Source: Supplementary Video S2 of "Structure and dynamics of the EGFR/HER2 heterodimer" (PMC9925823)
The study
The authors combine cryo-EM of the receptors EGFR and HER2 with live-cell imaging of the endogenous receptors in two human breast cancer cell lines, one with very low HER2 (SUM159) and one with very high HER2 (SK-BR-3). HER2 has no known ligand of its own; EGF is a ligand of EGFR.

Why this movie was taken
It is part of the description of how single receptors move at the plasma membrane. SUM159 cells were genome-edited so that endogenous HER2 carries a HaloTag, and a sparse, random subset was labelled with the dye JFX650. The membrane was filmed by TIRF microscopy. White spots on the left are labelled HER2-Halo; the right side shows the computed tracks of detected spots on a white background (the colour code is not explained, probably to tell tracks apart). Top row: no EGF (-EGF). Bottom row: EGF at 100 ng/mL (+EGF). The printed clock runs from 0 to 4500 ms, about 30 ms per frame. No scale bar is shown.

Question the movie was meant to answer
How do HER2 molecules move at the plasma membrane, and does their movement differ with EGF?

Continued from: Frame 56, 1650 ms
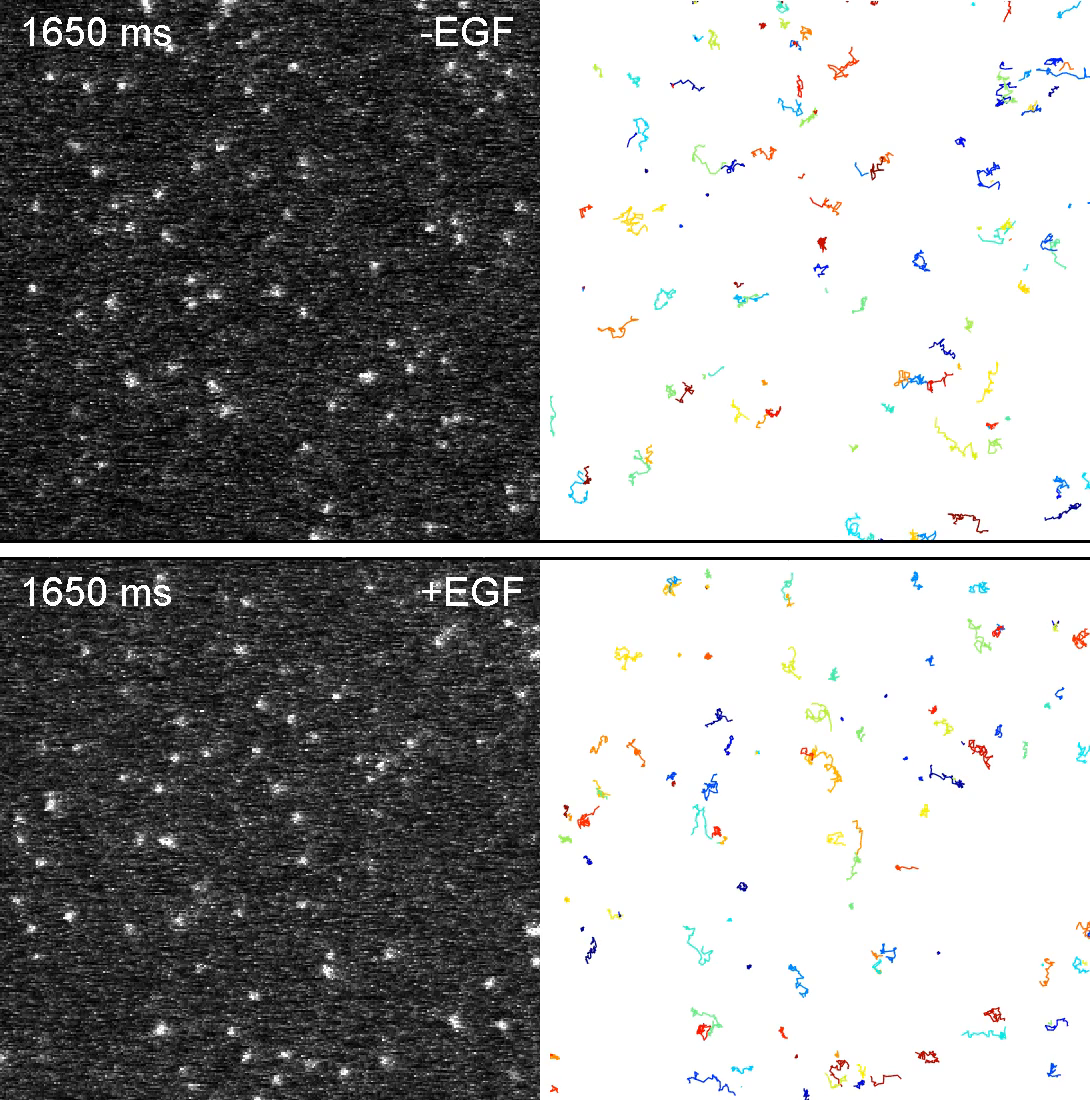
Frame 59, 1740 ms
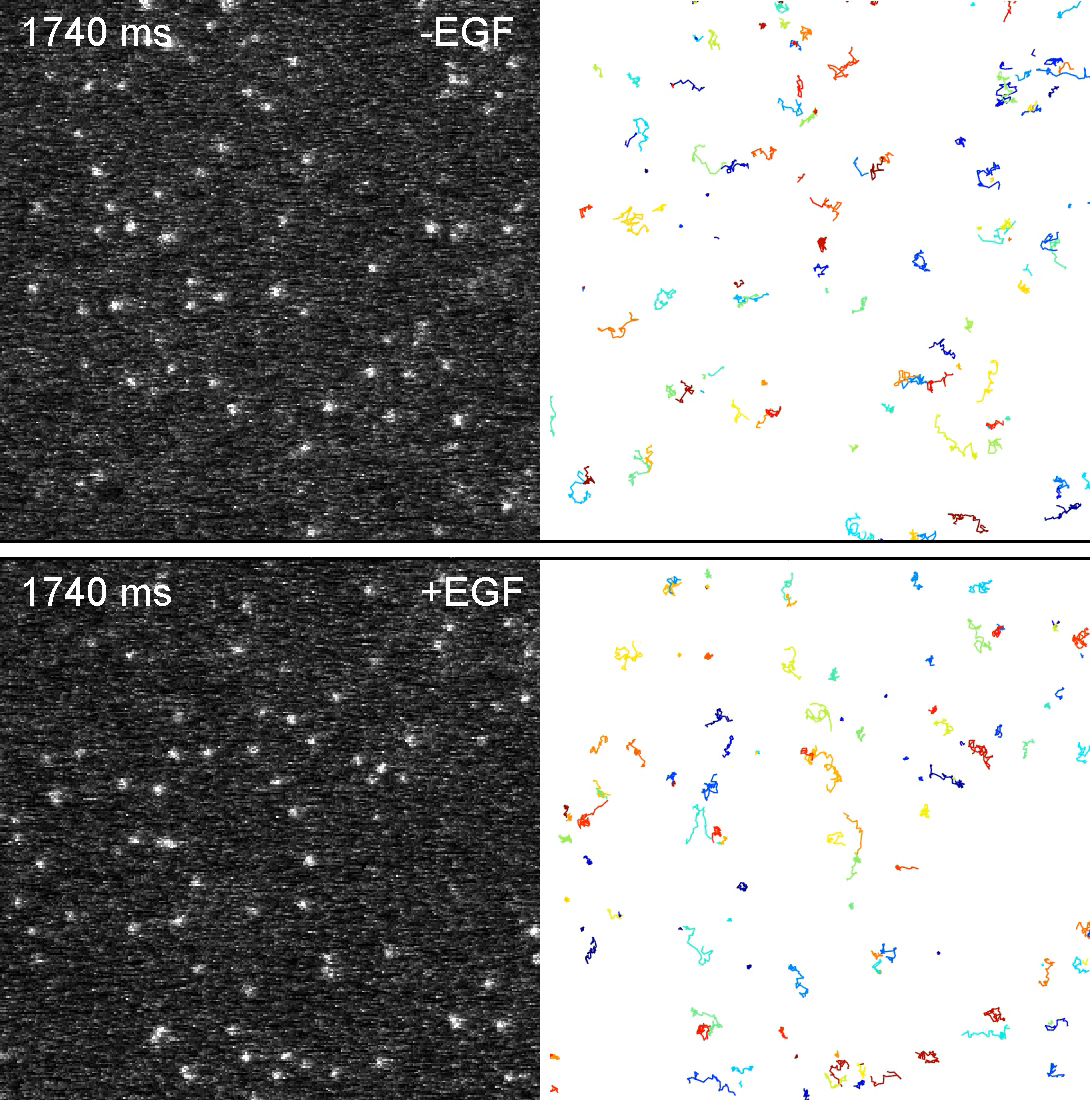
HER2 keeps making short diffusive steps, and in EGF one receptor begins to leave a patch it had been retracing. Its compact track extends outward by a spot width or more, while another receptor lengthens its winding path and a nearby knot only fills in more densely. EGF-treated HER2 can therefore still escape local confinement, perhaps across a gap in the actin meshwork or after losing a partner, though chance wandering would look the same.

Without EGF, two dim neighbouring receptors appear to draw together into one compact, brighter spot by 1710 ms, which persists at 1740 ms. This could be a brief encounter or overlap below the resolution limit; dye fluctuations could also brighten one receptor as the other fades, so it does not establish a HER2 pair. The loose trio remains grouped, extending its shared residence without showing binding. Ninety milliseconds adds no clear difference in mobility with EGF.

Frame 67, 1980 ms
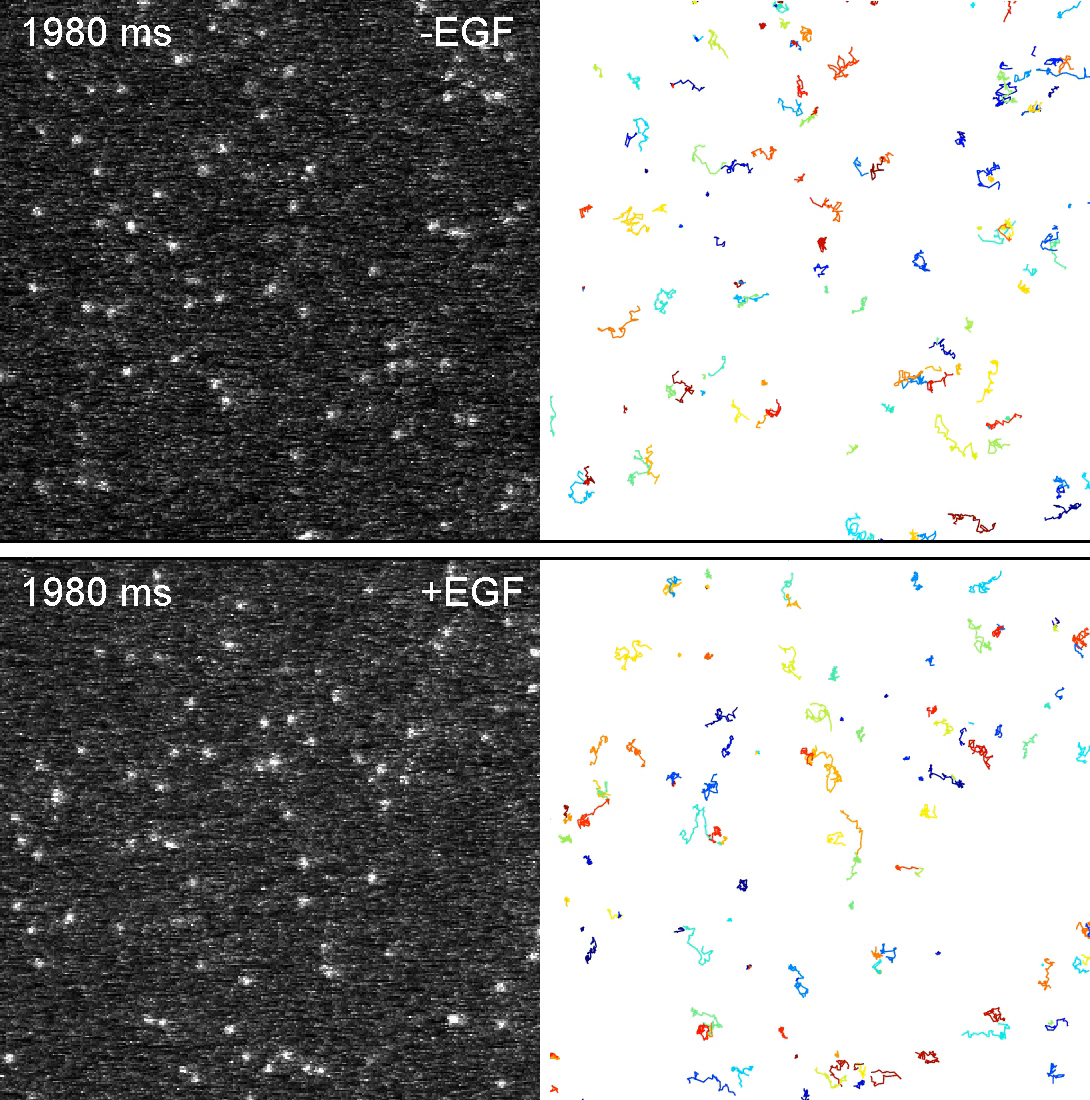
HER2 receptors meet and part within a few hundred milliseconds, and one such contact ends here without EGF. The bright spot that two receptors had formed around 1590 ms breaks up by about 1860–1890 ms, after roughly 270 ms, leaving a loose row in which two receptors lie side by side at 1980 ms. A track there now runs out by a few spot widths. The two HER2 molecules could have shared a compartment or a weak contact, but a chance overlap ending would look the same. Nearby, two other receptors draw closer but stay resolved, so proximity has not become visible pairing.

With EGF, the two receptors that met around 1620 ms stay together, mostly as one compact, bright spot, through 1980 ms. Some 360 ms is the longest contact so far; slow neighbours can overlap that long by chance, and unlabelled EGFR could be present unseen. Two other bright receptors come close together by 1950 ms, too briefly to call a complex. Several EGF-treated receptors lengthen their paths, one by edging out of a compact knot. Average displacement over this interval is similar in the two conditions.

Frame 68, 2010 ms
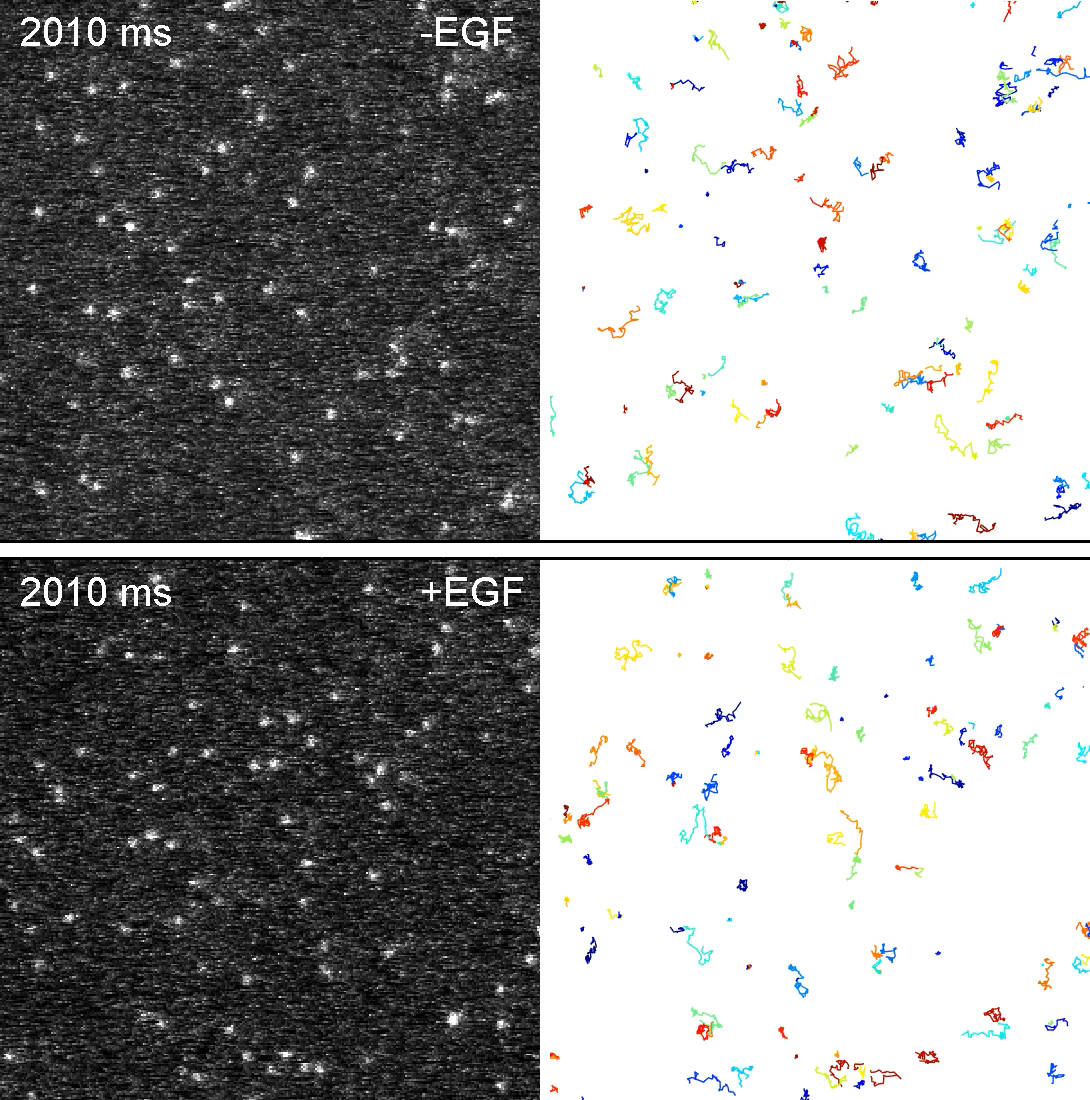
HER2 adds one short diffusive step, and most receptors in both conditions stay within about a spot width, so the tracks barely lengthen. Without EGF, two closely spaced receptors blur into a single broad spot by 2010 ms, and another close pair draws slightly nearer while staying resolved. The loose trio rearranges again without scattering, which extends its shared residence but still fits a common membrane compartment or weak contacts better than a rigid complex. Another bright pair keeps almost the same spacing, though 30 ms is too short to imply that the two are bound.

Several other receptors dim or brighten in place, probably because of dye fluctuation and noise, so this does not report receptors gained or lost. With EGF, several neighbouring receptors remain side by side and resolved, and the brightest spot stays put. No EGF effect on mobility can be read from this single step.

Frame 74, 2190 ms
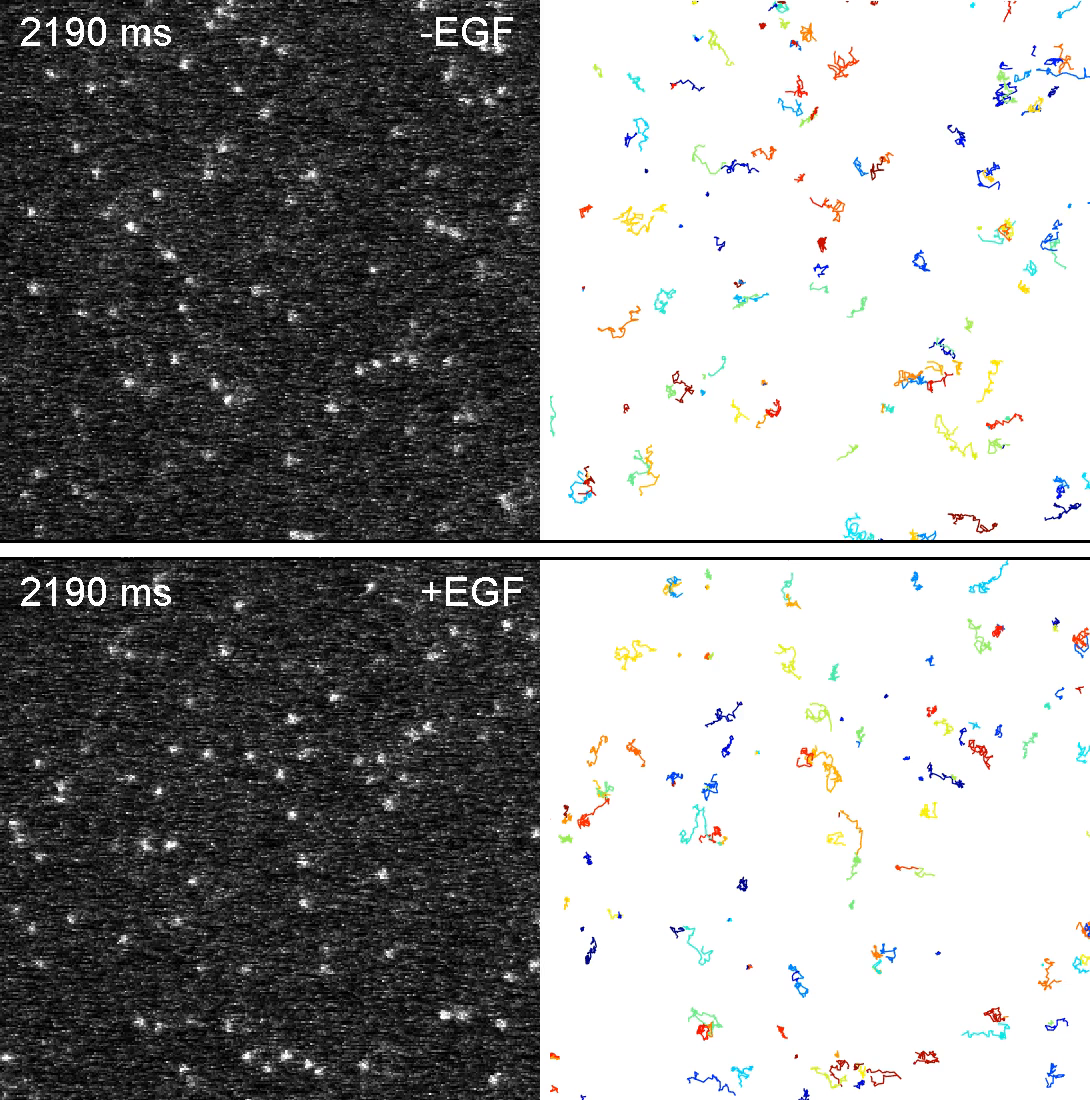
HER2 keeps wandering in both conditions, and groups of receptors loosen and reshuffle within about 0.2 s. Without EGF, several HER2 molecules in the crowded region draw together around 2100–2130 ms, then spread into a loose row of resolved spots by 2190 ms. Contact that fades this fast argues against one stable complex and fits diffusion through a shared region, although identities blur at closest approach. A separate bright pair keeps its spacing throughout. That is longer than a single step, but chance or shared confinement could still explain it.

With EGF, the brightest compact spot resolves into two side by side by 2130 ms. These are the two receptors that came together around 1620 ms, so their contact lasted roughly half a second and then ended. A reversible complex, perhaps including unlabelled EGFR, or two neighbours sharing a patch would both fit. Another receptor extends its short path outward by a spot width or more, while most older knots do not grow. One member of an EGF-treated pair vanishes, probably through bleaching or blinking. Steps are on average somewhat shorter with EGF, because more of those receptors barely move.

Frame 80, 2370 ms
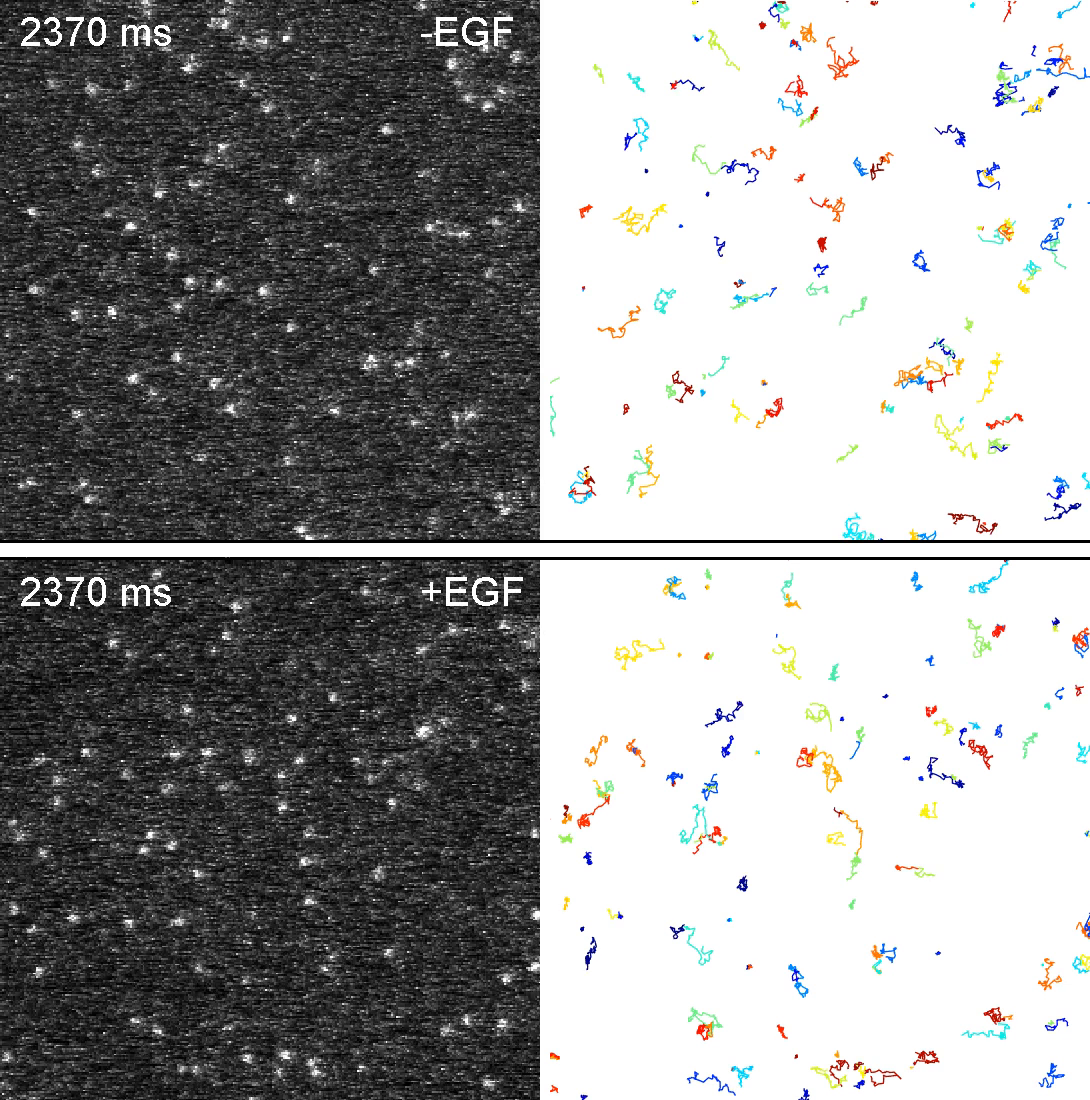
HER2 receptors in the crowded region without EGF regroup again. The loose row contracts within about 0.1 s into a blurred cluster and a neighbouring close pair, and both are still there at 2370 ms. Two such rearrangements in about a quarter second fit receptors sharing a patch of membrane and meeting repeatedly, perhaps held by the actin meshwork, better than one stable assembly, though individual identities are lost when spots blur. The bright pair that had kept its spacing now drifts apart to roughly one and a half times its earlier separation, so a tight bond between those two is unlikely. The trio still stays together while its spacing shifts.

One receptor without EGF extends out of its compact knot by a few spot widths. With EGF, another lengthens an already winding path, and two neighbouring receptors come together into one brighter, compact spot by about 2340 ms, too recent to distinguish pairing from overlap. Average steps are again a little shorter with EGF, which reflects more nearly stationary receptors rather than slowing of every HER2.

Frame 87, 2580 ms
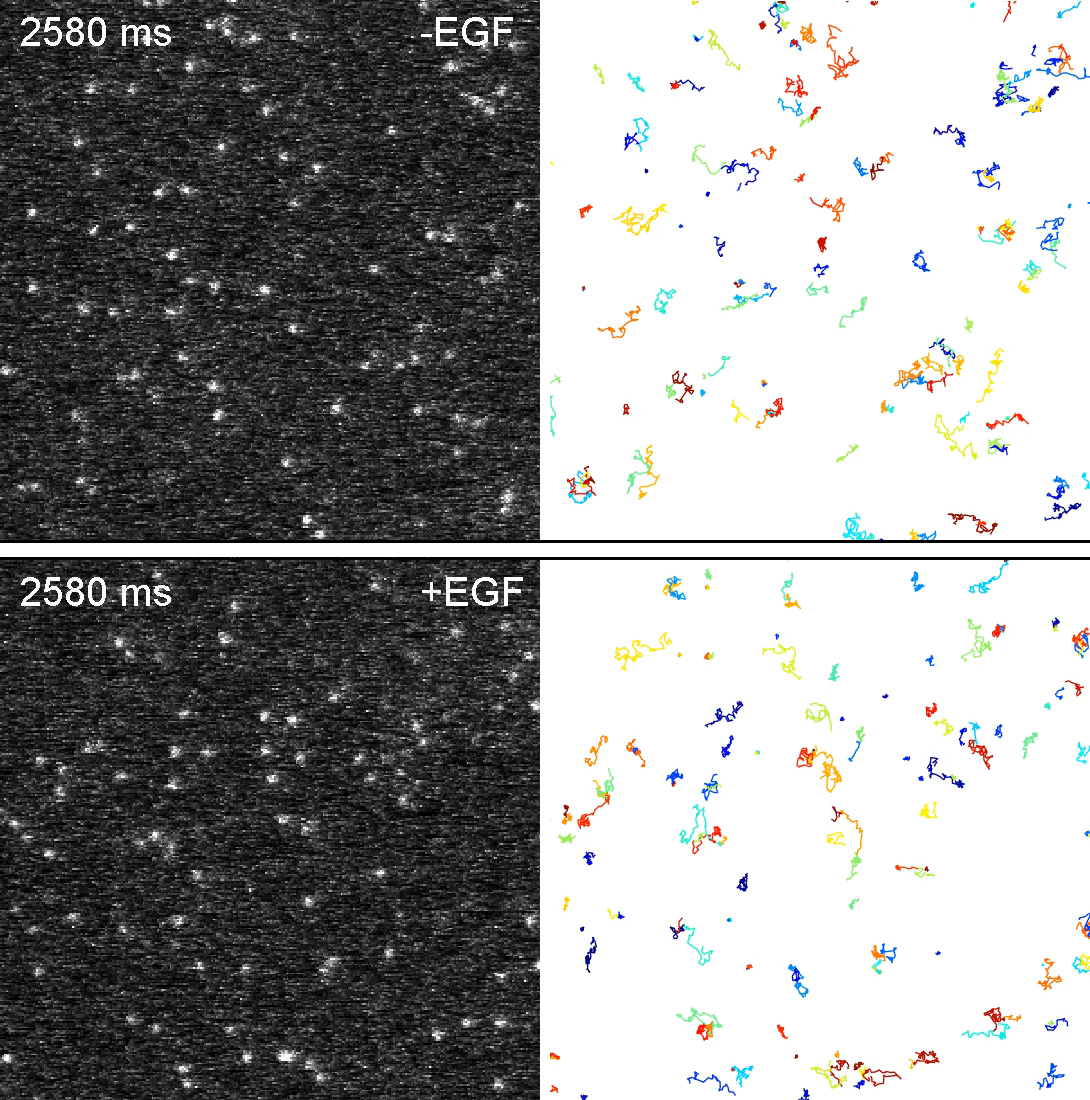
With EGF, the merger of two HER2 receptors proves short-lived. Their combined spot is compact and very bright from about 2340 to 2430 ms, stretches from 2460 ms and shows two neighbouring spots by about 2490 ms, both faint at 2580 ms. A weak or chance encounter of roughly 0.1 s fits this better than a stable pair, although dye fluctuation may account for the dimming. Another two EGF-treated receptors lie side by side from 2520 to 2580 ms but stay resolved, so they show proximity rather than binding.

Without EGF, the crowded group loosens again into a row of weaker, separate spots, extending its cycle of gathering and spreading. Elsewhere, one bright spot resolves into two between 2520 and 2580 ms, so it probably held at least two labelled HER2 molecules.

In both conditions only a few tracks lengthen, including a winding one with EGF, while most knots hardly change. EGF has not locked these two receptors together. It does coincide with a larger share of nearly stationary HER2, about 34% of the tracked receptors so far against 20% without it.

